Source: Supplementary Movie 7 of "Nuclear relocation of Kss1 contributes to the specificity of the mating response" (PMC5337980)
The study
The author films living budding yeast (Saccharomyces cerevisiae, W303 background) treated with mating pheromone, and uses mutants and kinase inhibitors to test what controls where Kss1 sits in the cell. Kss1 and Fus3 are the two MAP kinases activated by pheromone.

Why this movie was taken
It is the solvent control for an inhibitor experiment. The cells lack FUS3 and carry an analog-sensitive Kss1 (Kss1-as), which the drug NAPP1 can block; here they received only DMSO, 20 to 30 min before pheromone. α-factor (1 µM final) is added at time 0. Three panels show the same field: left, brightfield; middle, histone tagged with CFP (cyan), marking nuclei; right, Kss1-as-YFP (yellow), displayed at intensity range 100-900. Widefield fluorescence, 40x oil objective, 30 °C. The printed clock runs from -3 to +14 min over 18 frames, about 1 min apart. No scale bar is visible in the frames.

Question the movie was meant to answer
With Fus3 absent and Kss1 not inhibited, how is Kss1 distributed between nucleus and cytoplasm before and after pheromone, and does this change?

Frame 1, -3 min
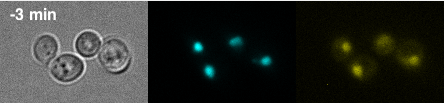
These haploid yeast cells are waiting for a mating signal. Normally α-factor binds the receptor Ste2, freeing Gβγ to recruit the scaffold Ste5 to the membrane, where the cascade Ste11→Ste7 phosphorylates the MAP kinases Fus3 and Kss1. In the nucleus these act on the transcription factor Ste12 and its repressors Dig1 and Dig2. Other work shows that inactive Kss1 binds Ste12 and the Dig proteins, which could anchor it there, while Ste7 can hold it in the cytoplasm.

Here FUS3 is deleted, so the pheromone signal must pass through Kss1-as, which keeps its kinase activity because the cells received only DMSO. The test is whether Kss1, once activated, stays nuclear when Fus3 cannot contribute.

Three minutes before pheromone, Kss1 is concentrated in the nuclei: in three of the four cells its brightest YFP patch coincides with the histone-CFP spot, above a dim cytoplasmic pool. The fourth, the rounder cell in the middle, shows Kss1 spread more evenly; its histone signal is also fainter and blurred, so its nucleus probably lies out of focus. The cells are round to oval with no mating projection, as expected for unstimulated cells. This is the baseline for judging any redistribution.

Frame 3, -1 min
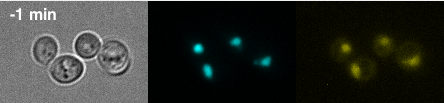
Kss1 holds its nuclear position in the unstimulated cells. In the rounder middle cell, where it looked evenly spread before, the brightest Kss1 signal now coincides with a more compact histone spot. Both markers sharpened together, which supports the earlier guess that its nucleus was out of focus, rather than real import of Kss1. The cells do not share one baseline, though: even with its nucleus sharper, the middle cell's nuclear Kss1 is only about three times its cytoplasmic level, against four to five times in the other three. It may have fewer free binding sites in the nucleus, or be at another cell-cycle stage; nothing here reports either.

The nuclei themselves are not still: in the lower and right-hand cells they change outline from minute to minute, and the Kss1 patch follows the histone each time. Nuclei in budding yeast are pulled about by microtubules and pressed by the vacuole, so this is probably ordinary jostling. The dim cytoplasmic Kss1 in these two cells surrounds a darker interior, probably a large vacuole that excludes the protein. A steady nuclear excess does not mean Kss1 is immobile; molecules could still be exchanging with the cytoplasm, with binding to Ste12 and the Dig proteins favouring the nucleus.

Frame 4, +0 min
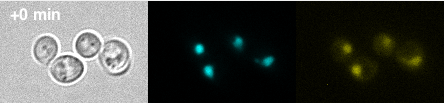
Α-Factor arrives at this time point, but Kss1 has not visibly moved: in all four cells its brightest signal still coincides with the histone-marked nucleus, above a dim cytoplasmic pool. This does not yet show that Kss1 resists the signal. In other work, receptor binding and Gβγ release take seconds, while MAP kinase phosphorylation builds over the first minutes, so the cascade has had little or no time to act. The brightfield brightening covers the empty background too, so it is not a cell response.

The nuclei keep changing shape. In the lower cell the elongated nucleus has become more compact, and the Kss1 patch has rounded up with it. In the right-hand cell both markers follow the same bent, tapering outline. Kss1 is thus still tracking the nucleus itself, and the coming minutes will test whether activation loosens that association.

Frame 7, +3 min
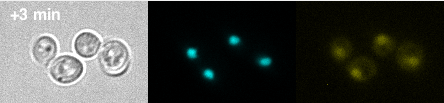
Kss1 leaves the nucleus abruptly in three of the four cells, which suggests the pheromone cascade has reached it without Fus3. At +1 min the nuclear patches in the lower and right-hand cells are as strong as before pheromone, and the left one is only slightly weaker. Between +1 and +2 min all three dim together, and by +3 min their nuclear signal has fallen from four to five times the cytoplasmic level to about three times. The histone spots stay bright and compact, so loss of focus does not explain this. Cytoplasmic Kss1 rises by roughly a tenth in the same cells, most clearly in the lower cell's rim around the vacuole, which bleaching could not produce, so protein has moved out of the nucleus. The exit is incomplete, since every nucleus still stands out. The middle cell, which had the weakest nuclear excess to begin with, has not changed.

The delay of one to two minutes and the near-synchrony fit activation of a MAP kinase. Probably phosphorylation within the Kss1–Ste12–Dig complexes weakens nuclear anchoring, so exchanging Kss1 spends more time in the cytoplasm, where Ste7 may hold it.

The left nucleus elongates, shifts and rounds up again with Kss1 following, so that reshaping is nuclear movement, not export.

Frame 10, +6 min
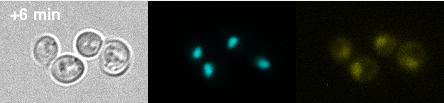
Kss1 completes most of its exit and begins to level off. By +5 to +6 min nuclear Kss1 in the left and right-hand cells is only two to two and a half times the cytoplasmic level, about half to two-thirds of what it was before pheromone, and in the lower cell about three times, while the raised cytoplasmic pool stays visible around the vacuole. In the right-hand cell the histone is as bright as before pheromone, so focus cannot account for its loss; in the left cell, where the histone dims a little as the nucleus stretches, it may exaggerate it slightly. Every nucleus remains the brightest site, so part of Kss1 is still retained.

The middle cell still does not join in: its patch softens and recovers as its nucleus turns, but its nuclear excess stays within its pre-pheromone range.

A fast fall followed by slowing fits a new balance of import, export and binding rather than wholesale expulsion. Probably active Kss1 weakens its own anchoring to Ste12 and the Dig proteins, though these frames cannot identify the step.

The left nucleus drifts steadily across its cell and the lower one turns and elongates, with Kss1 following. Microtubule pulling could explain this, but no mating projection has formed, so it is not evidence of orientation toward one.

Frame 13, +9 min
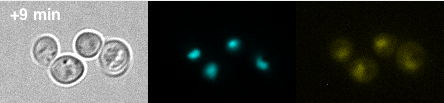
Kss1 has settled at a partial redistribution rather than continuing to leave. In the three cells that responded, its nuclear excess is about as weak at +9 as at +6 min, with nuclear Kss1 two to three times the cytoplasmic level, and the cytoplasmic pool stays raised. This fits a new balance in which some Kss1 remains bound in the nucleus, probably to Ste12 and the Dig proteins, while the rest exchanges with the cytoplasm. The middle cell keeps its own roughly threefold excess, no lower than before pheromone.

The nuclei keep moving. The left one swings toward the horizontal, the right-hand one bends, and the middle one blurs at +8 then sharpens again, while the lower one ends broader and dimmer, probably drifting out of focus. Kss1 patches soften and recover alongside such movements, so minute-to-minute wobble is partly focus. The loss itself is not: at +8 min the right-hand cell's histone is as bright as before pheromone and the left cell's nearly so, yet their nuclear Kss1 stays low.

The cells remain round; in other work, projections take much longer to form.

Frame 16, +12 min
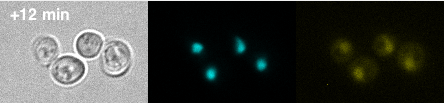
Kss1 holds its new balance: twelve minutes after α-factor, every cell still has its brightest Kss1 over the histone spot, but in the three cells that responded the nuclear excess is far below its starting level. In the lower cell Kss1 looks diffuse while its nucleus is broad and blurred at +11 min, then forms a distinct patch when the histone becomes compact at +12. The right-hand cell's Kss1 patch also sharpens as its stretched nucleus rounds up. The middle cell's patch strengthens over the same minute with its histone, although that cell never lost nuclear Kss1. Two markers sharpening together points to nuclear orientation or focus rather than sudden re-import. In the left cell Kss1 brightens slightly over the nucleus without a sharper histone spot, so a little rebinding is possible, but the change is no larger than the usual wobble.

Retained Kss1 could reflect incomplete activation, or Ste12 and Dig complexes that keep part of the pool bound while the rest exchanges; these frames cannot separate them.

The middle nucleus crosses its cell and becomes tapered, and Kss1 moves with it, probably through microtubule pulling or vacuole pressure. No cell has formed a mating projection.

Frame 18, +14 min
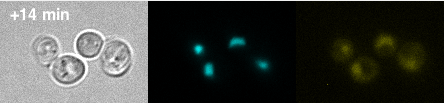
Kss1 ends the movie partly nuclear, fourteen minutes after α-factor and without Fus3. At +13 min all four cells keep a Kss1 patch over the histone. At +14 the patches soften again, but in three cells the nuclei change too: the middle one flattens from a compact oval into a crescent and Kss1 forms the same arc, the lower one lengthens, and the right-hand one dims. The vacuole probably presses the middle nucleus against the cell edge. The left cell's Kss1 also dims slightly over a compact histone spot, but one frame within the usual wobble is not a second exit.

Set against the cells before pheromone, the change is substantial. In the left, right-hand and lower cells the nuclear excess over the cytoplasm is now about half of what it was, and the lower cell's cytoplasmic Kss1 clearly rings the vacuole. The middle cell is the exception: its nuclear excess has shown no lasting fall, so either it has not answered the pheromone or its Kss1 was already near the balance the others have reached.

Some Kss1 is therefore retained, perhaps on Ste12 and the Dig proteins. If active Kss1 weakens its own anchoring to them, blocking it with NAPP1 should preserve more of the nuclear excess; this control alone cannot show that. No mating projection has formed.

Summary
Pheromone binding to Ste2 frees Gβγ, and the Ste11→Ste7 cascade then activates MAP kinases. With FUS3 deleted, the signal runs through Kss1-as, still active in DMSO. In other work, inactive Kss1 binds Ste12 and the Dig proteins in the nucleus, while Ste7 can hold it in the cytoplasm.

From -3 to 0 min Kss1 was enriched in all nuclei, four to five times over the cytoplasm in three cells but only about threefold in the middle one. Between +1 and +2 min the three strongly nuclear cells lost nuclear Kss1 almost together, and by about +5 min the loss had levelled off, with nuclear Kss1 two to three times the cytoplasmic level and a slightly richer cytoplasm. It then held to +14 min, wobbling with nuclear shape and focus. The middle cell showed no lasting change. Probably activated Kss1 loosens its nuclear anchoring, but activity and binding were not measured. No mating projection formed.

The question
Answered for distribution, in a small sample. Before pheromone, Kss1 is mainly nuclear above a dim cytoplasmic pool. Afterwards, in three of four cells, its nuclear excess falls to about half to two-thirds, starting between +1 and +2 min, and does not vanish. The right-hand and lower cells at +3 min are the best evidence: their histone spots are as bright as before pheromone, yet nuclear Kss1 is lower and cytoplasmic Kss1 higher. Neither focus nor bleaching produces that pair of changes, and the middle cell, imaged alongside, keeps its signal. In the paper's ste5∆ movie, where the pheromone signal is cut, Kss1 stays nuclear throughout, while fus3∆ cells with ordinary Kss1 lose it much as here. Fus3 is therefore dispensable for the exit. In the NAPP1 movie the loss is slower and there is little cytoplasmic gain, but the nuclear excess still declines to a similar level, so Kss1 activity probably speeds the exit without being its only cause.

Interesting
The direction is opposite to that of Fus3, which accumulates in the nucleus after pheromone, apparently because its phosphorylated form binds nuclear tethers including Dig1 and Dig2 (PMC2219999). Activation may tighten one kinase's anchoring and loosen the other's. The exit is clear here; the tether is a guess. Imaging Kss1 without Ste12 or Dig1, before pheromone, would test it.

Kss1 remains partly nuclear after the early exit. A bound fraction may persist on Ste12–Dig complexes, or activation may be incomplete. Retention is fairly certain, though out-of-focus light blurs its size. Photobleaching recovery, with and without Ste12 or the Dig proteins, plus a kinase activity reporter, could distinguish them.

The middle cell started with the weakest nuclear excess and did not lose it. It may be at a cell-cycle stage that blunts signalling, since G1 cyclin–CDK activity inhibits the pathway in other work, or its Kss1 may already have been largely released. Its steady level is fairly certain, although its nucleus moved through focus; the reason is unknown. Z-stacks of many cells carrying a Whi5 marker would test this.

The nuclei also reshape within minutes, before as well as after pheromone, and the middle one becomes a crescent by +14 min, probably pressed by the vacuole. A vacuole-membrane marker and brief nocodazole treatment would separate that from microtubule pulling.

